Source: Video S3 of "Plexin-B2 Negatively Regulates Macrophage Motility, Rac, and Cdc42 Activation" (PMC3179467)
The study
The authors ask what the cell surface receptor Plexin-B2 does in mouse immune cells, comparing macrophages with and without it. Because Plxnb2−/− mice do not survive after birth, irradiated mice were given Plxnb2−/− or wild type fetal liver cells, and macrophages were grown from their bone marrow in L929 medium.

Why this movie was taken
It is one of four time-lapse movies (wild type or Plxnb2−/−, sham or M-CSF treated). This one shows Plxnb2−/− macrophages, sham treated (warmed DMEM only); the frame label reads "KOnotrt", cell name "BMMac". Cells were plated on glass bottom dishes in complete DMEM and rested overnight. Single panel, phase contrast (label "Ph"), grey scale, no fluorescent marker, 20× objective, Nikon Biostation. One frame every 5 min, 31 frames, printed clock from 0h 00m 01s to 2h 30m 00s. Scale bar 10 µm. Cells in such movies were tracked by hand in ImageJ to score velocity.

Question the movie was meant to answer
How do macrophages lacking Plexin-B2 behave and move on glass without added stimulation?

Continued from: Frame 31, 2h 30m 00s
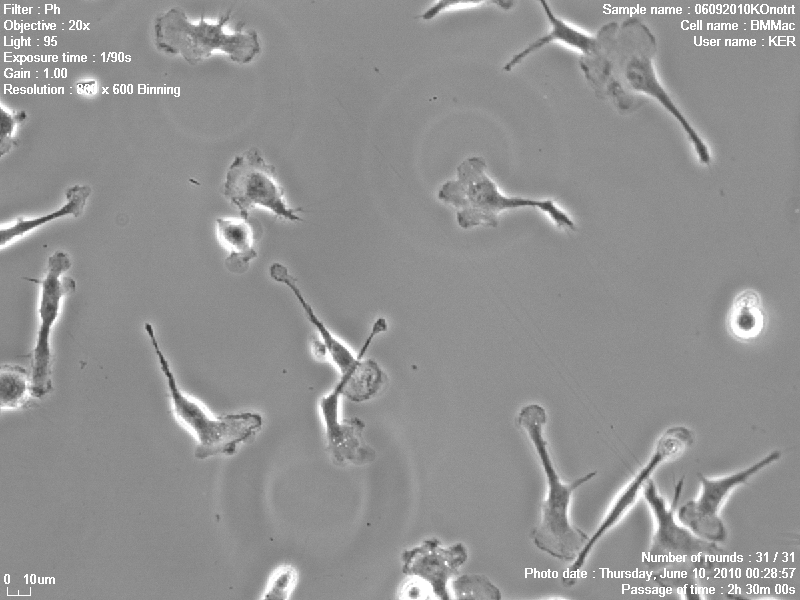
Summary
These Plexin-B2-null macrophages crawled for all 150 minutes without added M-CSF. A crawling macrophage pushes out a lamella by actin assembly, holds the glass through integrins and pulls its rear free by myosin contraction; those molecules are known from other work, not seen here. The cells began adherent and many were already polarised (0h 00m), and by 0h 10m they were extending fronts and withdrawing tails. Polarity was unstable. From 0h 20m, fronts collapsed and old tails became lamellae, sometimes within five minutes, and branched cells often resolved to one axis (0h 30m to 0h 50m). One cell near the top then ran persistently around 1h 00m. Rear release was often jerky, with tails fixed for minutes and then withdrawing up to about 50 µm (1h 40m, 2h 10m), though some retracted steadily. Neighbours overlapped from the start, and encounters from 1h 10m had mixed outcomes, including retreat, rounding and crossing. Tail tips were reopening as fronts at 2h 30m, and one bright, round cell at far right hardly moved throughout.

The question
Partly. Macrophages lacking Plexin-B2 adhere, polarise, crawl and turn on glass without added stimulation, so the receptor is not required for these steps. Crawling and reversal show from 0h 10m to 0h 30m, persistent running around 1h 00m, and continued activity at 1h 50m and 2h 30m. Behaviour varies from runners to nearly fixed cells, and frequent reversals spend much of the motion on turning: the Y-shaped cell ended about 15 µm from where it was at 0h 20m after a path of more than 200 µm. This movie alone cannot say whether losing Plexin-B2 changes speed. In the study's sham-treated wild type movie, well-separated cells moved about half as fast (median roughly 0.4 against 0.9 µm per minute) and cell outlines shifted less between frames. That suggests faster motion without the receptor, but it is one field each, with few cells; a real test needs tracking over many fields and separate cultures. Complete DMEM may also contain growth factors that sustain the motility.

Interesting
1. Tail tips become fronts, sometimes while the old front persists (0h 40m, 2h 30m). Rac activity may restart at the rear because front dominance is weak. The reversals are clear, but at least one wild type cell also reverses, so any link to Plexin-B2 is a guess about frequency. Test: image Rac and RhoA biosensors in both genotypes, count reversals, and re-express Plexin-B2.

2. Rears stay anchored while fronts advance, then let go suddenly (1h 40m, 2h 10m); the fork-tailed cell at left holds one tail point for most of the last 50 minutes. Adhesions probably yield under myosin tension. The jerky release is clear; the mechanism is moderately likely. A wild type cell also keeps a long tail, so anchorage itself does not depend on losing the receptor. Test: traction force microscopy with labelled paxillin, faster imaging, and low-dose myosin inhibition.

3. Some cells cross neighbours and keep moving (1h 40m, 2h 25m), while one bright cell repeatedly rounds and respreads without dividing (0h 40m to 2h 30m). In osteoblasts, the related Plexin-B1 collapses a touching protrusion and raises a new one elsewhere (PMC5482063), so losing Plexin-B2 might weaken contact repulsion. In HeLa cells Plexin-B2 promotes Rnd3-induced rounding (PMC5117210), so rounding here must use another route; a wild type cell rounds and respreads too. Confidence is low, because encounters are few and outcomes mixed. Test: score collisions in mixed wild type and null cultures, with and without Sema4 ligands.

